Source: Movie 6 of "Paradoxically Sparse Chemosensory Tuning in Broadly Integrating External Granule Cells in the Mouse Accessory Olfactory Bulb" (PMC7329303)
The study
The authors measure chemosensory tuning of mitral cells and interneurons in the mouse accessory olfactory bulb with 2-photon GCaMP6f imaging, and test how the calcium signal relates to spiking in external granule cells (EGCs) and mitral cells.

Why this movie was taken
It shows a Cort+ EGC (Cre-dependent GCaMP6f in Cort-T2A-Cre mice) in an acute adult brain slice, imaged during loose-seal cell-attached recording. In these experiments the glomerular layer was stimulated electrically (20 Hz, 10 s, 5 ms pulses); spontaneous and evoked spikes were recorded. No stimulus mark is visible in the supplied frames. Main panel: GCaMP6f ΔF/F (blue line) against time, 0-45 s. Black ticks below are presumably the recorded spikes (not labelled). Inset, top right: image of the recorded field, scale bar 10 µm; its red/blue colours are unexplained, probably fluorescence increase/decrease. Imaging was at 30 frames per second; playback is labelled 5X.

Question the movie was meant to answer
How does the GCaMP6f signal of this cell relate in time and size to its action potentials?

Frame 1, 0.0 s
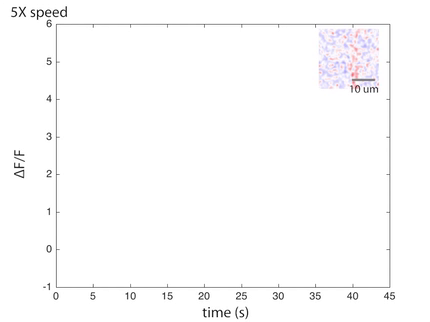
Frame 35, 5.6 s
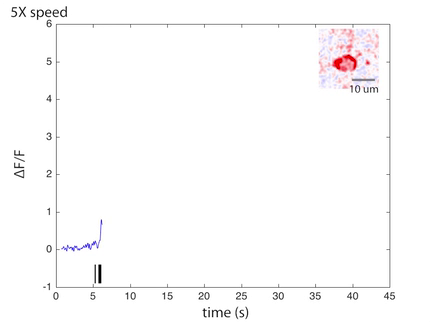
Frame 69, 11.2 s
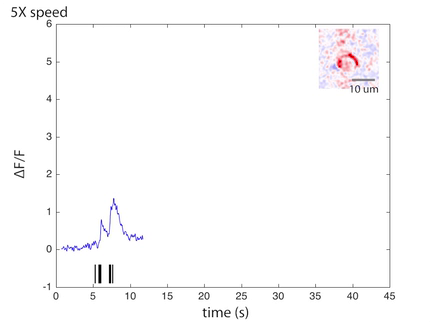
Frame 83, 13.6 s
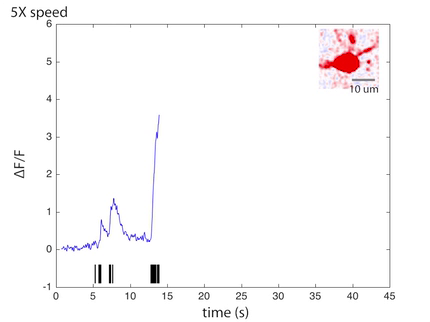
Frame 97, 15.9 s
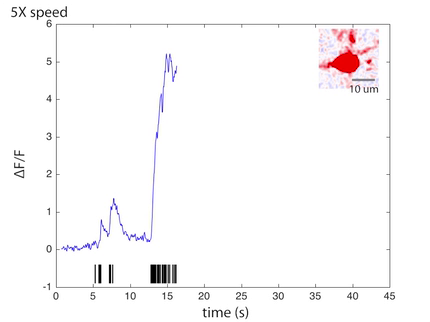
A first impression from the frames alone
All firing falls in one window of about 11.6 s starting just after 5 s, so early bursts and the long train could be parts of one delayed, escalating response. Seen: every tick lies between about 5.2 and 16.8 s, with silence before and about 28 s of silence after. The protocol used 10 s of 20 Hz stimulation. Inference: if stimulation began near 5 s, the first tick came within about 0.2 s, the cell fired only two short bursts, paused about 5 s during constant stimulation, then fired its main train about 7.5 s after onset, with the last run (15.7-16.8 s) after stimulus offset. My notes favoured only the train as evoked. The alternative timing implies slow recruitment by mitral cell bursting, with build-up or escape from inhibition, and after-discharge. The stimulus time is not shown, and ΔF/F creeps up from before 5 s, which this timing does not explain.

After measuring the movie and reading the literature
Early bursts were spontaneous, not a delayed response
The one recorded cell does fire only between about 5 and 17 seconds, but the paper's own figure shows the early bursts of this same recording under the label "spontaneous", so the idea that bursts, pause and long train form one slow response to stimulation from 5 s is not supported.

The stimulus time in this sweep is not shown and cannot be recovered, so the test that would settle the question cannot be run. What follows rests on one cell, one sweep, and the authors' own labelling.

The pattern is real. The external granule cell fires once at about 5.2 s, a cluster at 5.7-6.1 s and a burst at 7.1-7.6 s. It is then quiet for about 5 s and fires a dense train from 12.7 to 16.75 s. No tick appears before 5 s or in the 169 frames after 17.2 s, and the same measure picks up visible single ticks.

The interpretation is not supported. In Fig. 6F, 'EGC 2', headed 'Spontaneous', shows a single spike, a cluster, a burst and a last spike, with calcium creeping up beforehand. Digitised by eye, it fits this movie at one place, 2.7 to 11.3 s (r = 0.98; next best 0.74). The fit survives jitter in 40 of 40 draws and is best at the printed time scale. Spikes aligned separately give the same offset and agree within 0.07 s; the wrong panel and the wrong movie do not match. Movie 7 behaves alike: its late portion is 'MC 1', 14 of 14 spikes. By that label no stimulation ran from about 5 s, so the 'pause during constant stimulation' and 'after-discharge' lose their basis. It also accommodates ΔF/F rising before 5 s.

Three measurements sit less comfortably. The digitised amplitude is about 10% off (slope 0.90). The image around the soma brightens during the early bursts as well as the train, which corrects my earlier statement. And ΔF/F falls little during the pause (-0.021/s against -0.046/s at the same level later), with overlapping intervals. The surround follows the soma and contains its processes, so none of these dates a stimulus, but they are why some probability stays with the delayed response.

Whether the 12.7 s train is evoked is inference. One example EGC in Fig. 6G, with the stimulus marked, fires from bar onset, and the Fig. 6F excerpt ends just before the train. But no mark is shown, the train lasts only 4 s, and spontaneous mitral cell bursting is known in AOB slices (PMC7244196). Cause and mechanism are untested.

The early bursts are already plotted in the paper as spontaneous. Nothing new is left beyond linking movie to figure. Nothing here speaks about external granule cells in general.

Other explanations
1. One delayed, escalating response to stimulation from about 5 s (the finding): about 4%. For: all spikes in about 11.6 s; surround brightens from about 5.2 s; little decay in the pause. Against: the same stretch is published as spontaneous; ΔF/F rises before 5 s; the one example evoked EGC responds at onset. Needs a mislabelled panel. 2. Whole sweep spontaneous, with the long train driven by a spontaneous mitral cell burst: about 30%. For: neither movie title mentions stimulation; mitral cells in AOB slices burst spontaneously for about 6-9 s (PMC7244196); EGCs receive robust excitatory input. Against: the train is much larger than this cell's labelled spontaneous events and the excerpt stops just before it. 3. Train as rebound after a stimulus ending near 12 s: under 5%; it needs stimulation during the stretch labelled spontaneous. 4. Artefact (missing ticks or spliced frames): under 2%; tick ink is stable and ΔF/F follows the ticks. Rivals 2 and 3 compete only with part (b).

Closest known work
PMC7329303 (opened; the source): Fig. 6F plots the early bursts of this sweep as spontaneous; the 12.7 s train is not plotted. PMC6712203 (opened, passages): EGCs have robust spontaneous excitatory input and relatively high sustained firing; no delayed response to a stimulus train in the passages read. PMC7244196 (opened, passages): spontaneous slow bursting of AOB mitral cells in slices; a possible driver, different cell type. PMC4684409 (opened, passages): AOB mitral cells keep firing after brief stimulation; persistence rather than delayed start, different cell type. PMC5056313 (abstract only): main-bulb granule cells under glomerular theta bursts; plasticity, not delayed recruitment. Left as new: nothing beyond matching the movie to the figure.

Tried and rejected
Inset surround as a stimulus sign: my first report said it shows no distinct step at 5 s; a direct count corrects this. It averages 2.6 before 5.1 s, 12.8 at 5.2-8.3 s (peak 25, above the quiet 99th percentile of 13.8), 6.3 in the pause and 32 in the train. It follows the soma (r = 0.71) in both bouts, and the cell's processes cross it, so it cannot date the stimulus and no longer counts for an evoked train. Slow decay in the pause: intervals overlap, so undecided. Chance match of Fig. 6F panels: controls failed to match, as they should. Tick counts inside dense clusters are unresolved.

